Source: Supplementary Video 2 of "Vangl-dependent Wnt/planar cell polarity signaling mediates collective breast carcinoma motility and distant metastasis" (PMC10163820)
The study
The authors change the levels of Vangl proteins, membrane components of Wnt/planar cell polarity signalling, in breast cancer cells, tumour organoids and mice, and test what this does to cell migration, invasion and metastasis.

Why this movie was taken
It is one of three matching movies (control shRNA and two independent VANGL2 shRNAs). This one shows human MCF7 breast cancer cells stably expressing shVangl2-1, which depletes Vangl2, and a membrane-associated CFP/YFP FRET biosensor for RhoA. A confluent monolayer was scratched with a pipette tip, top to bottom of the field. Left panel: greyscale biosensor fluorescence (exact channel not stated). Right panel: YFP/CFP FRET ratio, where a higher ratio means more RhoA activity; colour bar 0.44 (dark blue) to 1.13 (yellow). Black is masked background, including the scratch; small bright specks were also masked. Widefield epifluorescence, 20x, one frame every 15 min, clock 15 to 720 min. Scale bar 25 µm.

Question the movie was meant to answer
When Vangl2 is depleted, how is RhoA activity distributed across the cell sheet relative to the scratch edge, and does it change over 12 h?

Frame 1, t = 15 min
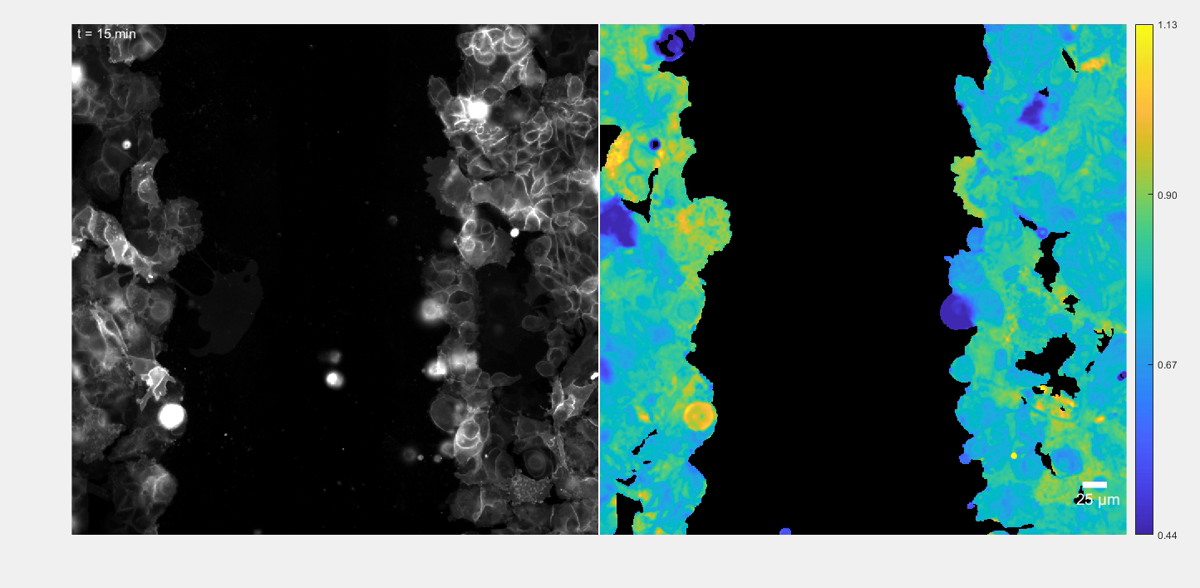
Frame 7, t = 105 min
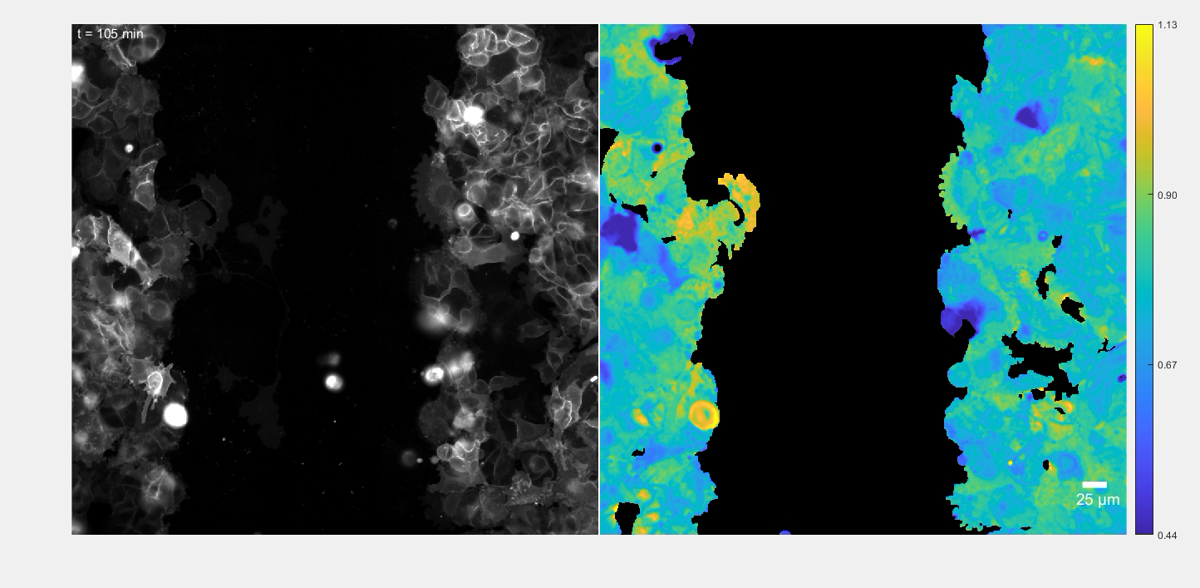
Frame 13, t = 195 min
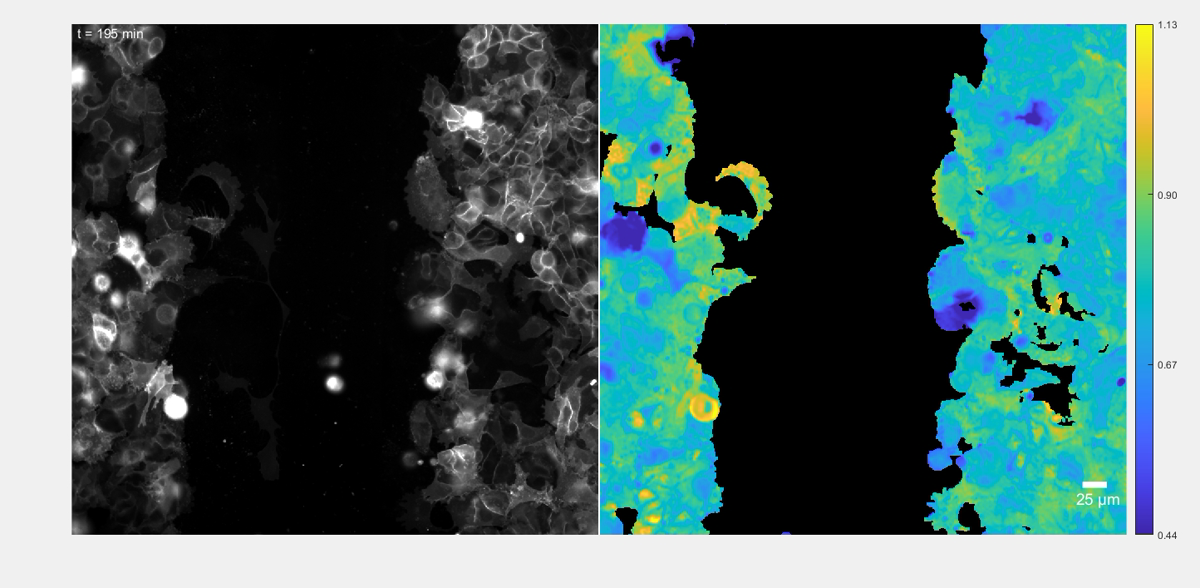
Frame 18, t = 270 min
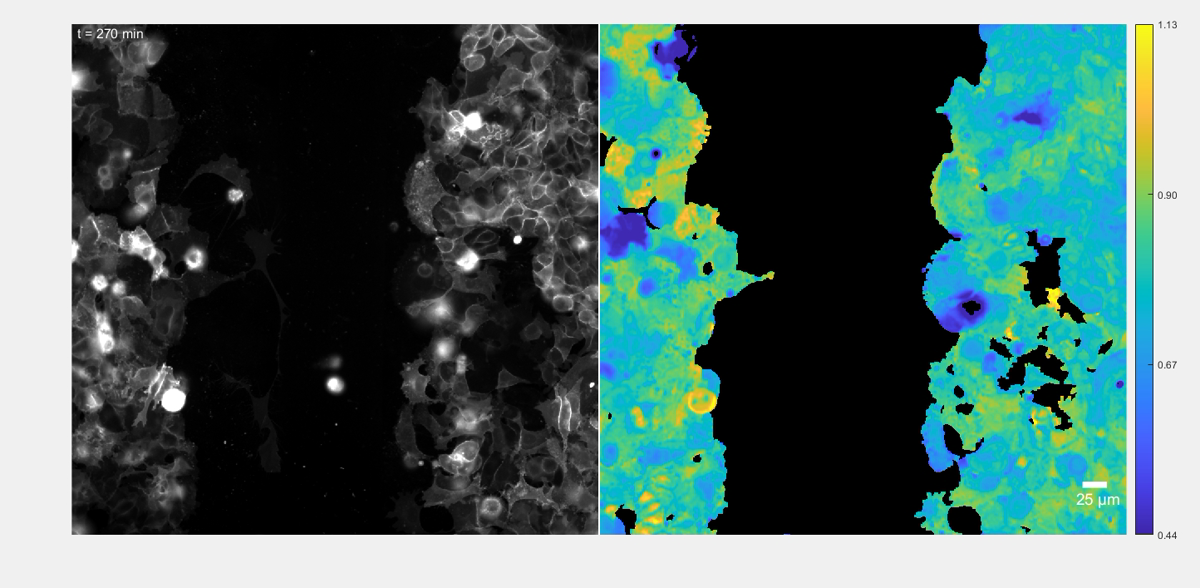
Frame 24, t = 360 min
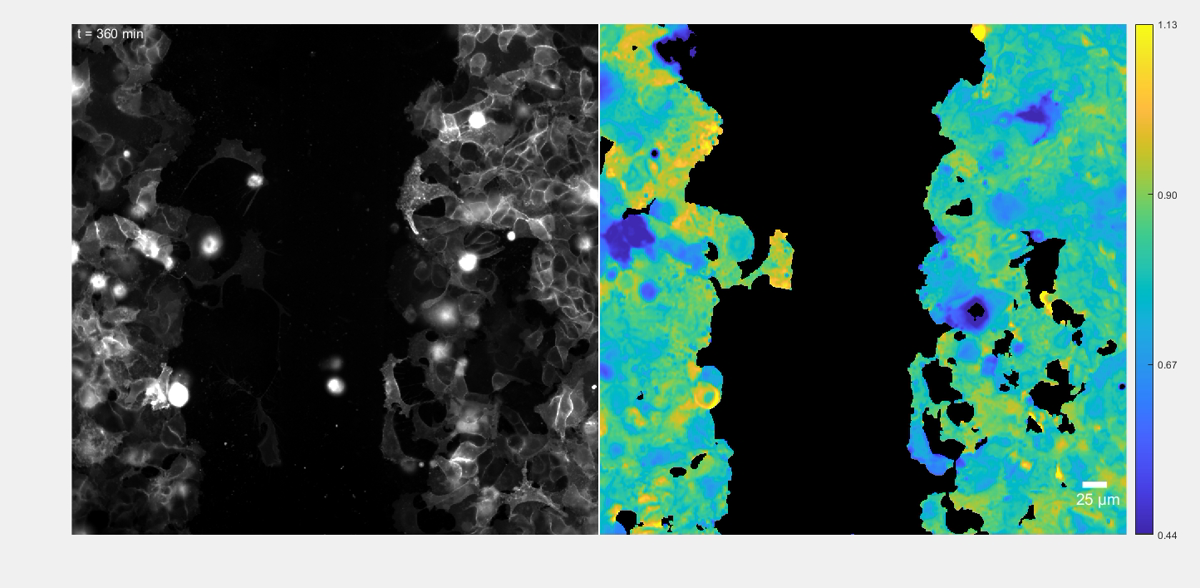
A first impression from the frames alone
A remote lamella with no visible cell body survives for hours on thin tethers, then cytoplasm refills its tether. Seen: a faint flat sheet with no visible nucleus lies in the gap from the first frame, joined to the margin only by strands. It keeps changing shape for over 4 h. The edge cell's extension grows along an existing strand (frames 10-18), and by frames 19-21 the strand has become a broad lamella reading about 0.92-0.98. Inference: the scratch may leave part of a sheared edge cell attached at a distance. That part could stay alive through a membrane tube and guide the cell body back along it, so this advance would be reoccupation of old ground and not new protrusion. Alternatives are fusion of contacts between two cells, or a continuous lamella too thin to detect.

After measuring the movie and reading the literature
Cell fronts run off on threads, then rejoin
In three films of scratched breast cancer cell sheets, one per condition including the control, a thin cell front with no visible nucleus hung in the gap on fine threads and later rejoined the sheet; in two of the three it could be seen growing out of the margin after filming began, so the scratch need not have torn it off.

What cannot be tested comes first: no nuclear label, bleaching or severing exists, and the birth of the sheet in question was not filmed. Open tubes and cytoplasmic flow are therefore inferences.

The observation itself is real. With the raw panel brightened, frame 1 shows a smooth fan, about 80 by 100 µm, lying in the wound and joined to the margin by a few strands. It crawls at about 1.2-1.7 µm/min over the first half hour while its area stays near 4,200 px2, and at frame 4 it divides into two main lobes joined by a thread. No nucleus is visible; two of two nucleated neighbours still show nuclear rings after being dimmed towards its brightness.

The lobes have different fates. The strand to the upper lobe stays about 2 px wide until frame 17, then broadens to about 28 px by frame 22, and bright puncta enter the formerly smooth lobe. At first contact there is no sign of one sheet lying over another; by frames 22-23 brighter pixels reach 7-8%, so a neighbour's involvement is not excluded. The lower lobe contracts, slides up its thread and disappears between frames 41 and 42, roughly 10 h into the movie, having lost about half its integrated signal.

The interpretation is half right. Growth along an existing thread is seen, though part of it starts from a swelling in the middle of the thread. Shearing by the scratch is not needed. I followed three tethered lamellae, one per field. Birth was filmed in two, and both grew out of the margin. In the control, the site is empty at frames 1 and 2, a lamella appears at frame 3, and its neck is reduced to strands by frame 5. At least one piece rejoined in all three, but clean widening of a thread is seen in only one. Vangl2 depletion is not required.

One reading needs correcting. The lamella that appears in the ratio panel at frame 19 was already in the raw panel and had been masked as too dim. Faint advanced lamellae are left out of the ratio map until they brighten.

The source passages read do not describe this; Fig. S7b appears to include the control lamella without comment. Nearest known are leukocytes that break into motile cytoplasts when retraction control fails. What may be new is a tethered version in an epithelial cancer sheet, including untreated controls, in which pieces rejoin.

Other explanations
1. Scratch-sheared remnant (the reader's proposal), about 15% for this sheet. For: present at frame 1, birth unseen. Against: 2 of 2 filmed births are protrusions from the margin, and the target crawls with a smooth leading edge.

2. A neighbouring cell crawls over, touches or fuses with the upper lobe, about 30% for the rejoining step only. For: the edge extension is brighter and punctate (about 19 against 16), and bright pixels (28 or more) reach 1.9, 6.9 and 8.4% of the region in frames 21-23. Against stacking: such pixels are 0-0.2% in frames 18-20, when contact is made, and the profile along the junction grades without a doubled band. Puncta or a rounded neighbour may explain the later rise; I did not separate them. Contact or fusion without overlap is not excluded.

3. Continuous lamella too thin to detect, under 5%: the loop interior reads 2-3, like empty gap, while tethers about 2 px wide are detected.

4. A whole flat cell with an unseen nucleus, about 7%: nuclear rings stay visible in 2 of 2 dimmed neighbours, and no lobe shows one after the split.

5. Artefact: under 2% for the raw sheet; true in part for the frame-19 ratio jump.

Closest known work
PMC7265309 (passages read) is the nearest opened. Dendritic cells with microtubules depolymerised or the RhoA activator Lfc removed fail to retract competing protrusions and auto-fragment into migratory cytoplasts. Same: a motile front loses coherence with its cell and keeps moving. Left as new: an epithelial cancer line including its control, open glass, threads kept, pieces rejoining.

PMC10723291 (passages read): a worm leader cell lacking Rac-pathway genes fragments and the enucleate patch leads outgrowth; mutant, in vivo, no rejoining in the passages read.

PMC2645504 (passages read): model of cytofission leaving a thin cable; cites crawling keratocyte fragments; Dictyostelium and theory.

PMC5206284 (abstract only): models of stationary and moving lamellipodial fragments.

PMC7617726 (abstract only): migrasomes as swellings on retraction fibres, resembling the tether beads.

Ten searches, matching only titles and abstracts, found no tethered lamella that rejoins in MCF7 or scratch assays; absence from them is weak evidence.

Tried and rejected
Scratch shear as a necessary cause (2 of 2 filmed births are protrusions). Vangl2 specificity (present in the control). Stacked sheets at first contact (0-0.2% bright pixels in frames 18-20; less clear by frames 22-23). Thin continuous lamella. The frame-19 ratio jump as pure growth. The numerical nucleus comparison was weak (boxes caught edges), so the dimmed-image comparison is used. Event rates not attempted. Control lobe areas after frame 7 not used, because lobes merge with neighbours in the segmentation.

